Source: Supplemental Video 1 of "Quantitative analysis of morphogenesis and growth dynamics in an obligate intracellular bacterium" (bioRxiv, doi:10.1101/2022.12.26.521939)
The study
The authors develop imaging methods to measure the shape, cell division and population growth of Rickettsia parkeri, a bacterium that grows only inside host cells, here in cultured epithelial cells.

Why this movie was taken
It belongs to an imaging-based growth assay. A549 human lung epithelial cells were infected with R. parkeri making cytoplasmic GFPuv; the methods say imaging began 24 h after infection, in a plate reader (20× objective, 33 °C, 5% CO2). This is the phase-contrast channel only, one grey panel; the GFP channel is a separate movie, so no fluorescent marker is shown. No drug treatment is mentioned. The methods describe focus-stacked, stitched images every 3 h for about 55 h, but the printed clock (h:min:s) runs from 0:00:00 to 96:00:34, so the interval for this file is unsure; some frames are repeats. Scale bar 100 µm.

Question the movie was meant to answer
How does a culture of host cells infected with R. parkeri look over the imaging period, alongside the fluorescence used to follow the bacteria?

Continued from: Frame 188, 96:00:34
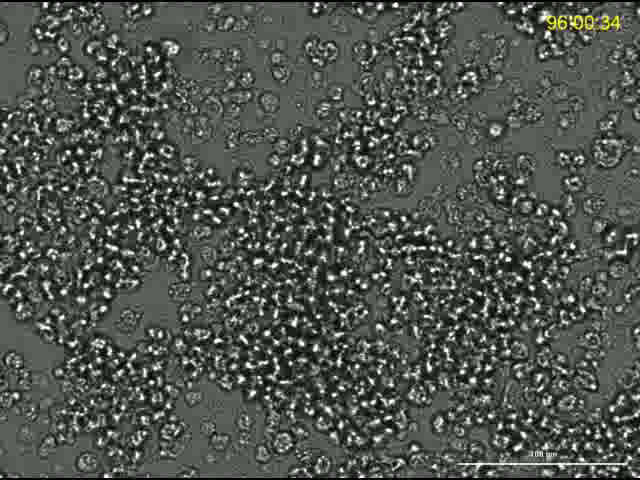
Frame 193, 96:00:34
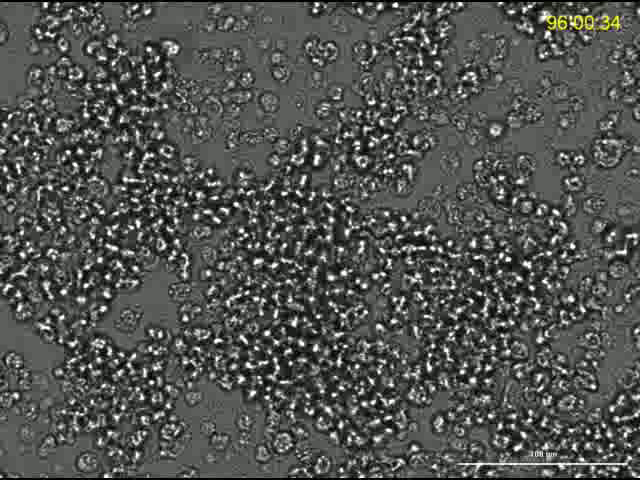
The A549 remains show no new change, because the clock still reads 96:00:34 and every cell, including the granular body in the left-central gap and the bright round body in the upper-right gap, keeps its place: this is the same time point repeated. It therefore adds no evidence that the dead layer is stable, and it cannot show whether that bright body was drifting past or had settled.

The biological endpoint stays as described at the last time point: compact, rounded host cells in aggregates, with no spread A549 cells in view to offer *R. parkeri* a new habitat. Whether bacteria remain inside these cells, were released or are still alive needs the GFP channel and a viability test, since retained GFPuv alone would not prove living bacteria.

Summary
A549 epithelial cells are the only habitat *R. parkeri* has here: it divides in their cytosol and, from other work, spreads through their contacts by actin-based motility (PMC9237051). At 0 h the hosts form a spread, mostly joined sheet with gaps. Through 24 h they stay attached while a central mound loosens, then compacts. Between 30 and 36 h the sheet draws into thicker clusters joined by bridges, probably because contraction and cell-cell grip outweigh hold on the plastic. The layer then fails quickly: most cells are flat at 39 h, rounding is clear by 42 h and steepest between 45 and 48 h, and nearly all cells are small, refractile and rounded by 51 h, probably dying. The layer is rearranged throughout until 54 h, then settles, shedding loose material; swollen, ring-like bodies are present from 54 h. From about 72 h it is nearly static, apart from one abrupt clump loss between 75 and 78 h and loose cells drifting past. No spread host reappears by 96 h. Bacteria are never resolved.

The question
The movie answers the question partly. It clearly shows how the infected culture looks every 3 h: a largely intact sheet at 0 h, a retracting network by 36 h, collapse between 39 and 51 h, and settled aggregates of rounded cells from about 63 to 96 h. Attached, connected hosts were abundant until about 39 h, roughly 63 h after infection if imaging began at 24 h as the methods say. In the companion GFP movie, a wider field, the signal begins to rise at about 30 h; roughly two thirds of its rise comes between 45 and 54 h, and it then levels off slightly lower. Bacterial GFP therefore accumulates while the hosts round up and stops rising once almost all are rounded. The later plateau probably reflects retained GFPuv, and dead-cell autofluorescence could add to it. This movie cannot show bacterial load, which cells were infected, whether the rounded cells are dead, or whether infection caused the collapse; the last needs an uninfected control, which none of the paper's movies is described as providing.

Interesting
1. Rounding sweeps a long-stable layer within about 9 h (39 to 48 h), as bacterial GFP climbs most steeply. This could mean that many hosts reach a tolerable bacterial load together, or that medium runs out. A GFPAa-strain culture collapses at a similar time, but a more confluent culture infected with a BFP strain is still mostly spread at 54 h, so hours of imaging alone do not fix the timing. The synchrony is clear, the cause unsure. Test: vary the infecting dose, include uninfected and medium-refreshed wells, and add a death dye alongside GFP.

2. The sheet contracts into bridged clusters (30 to 36 h) before rounding. Infection may weaken substrate adhesion before death, or crowding may drive contraction. Moderately sure of retraction, unsure of infection's role. Test: traction force microscopy and focal-adhesion staining, with and without bacteria, and myosin inhibition.

3. Compact, rounded cells persist for about 45 h after collapse, some beside swollen, ring-like bodies. They could enclose bacteria after host death and differ in death mode. Persistence is fairly certain; death mode and contents are guesses. Test: caspase and membrane-permeability markers, GFP imaging, and plaque assays on separated medium and cell remains.

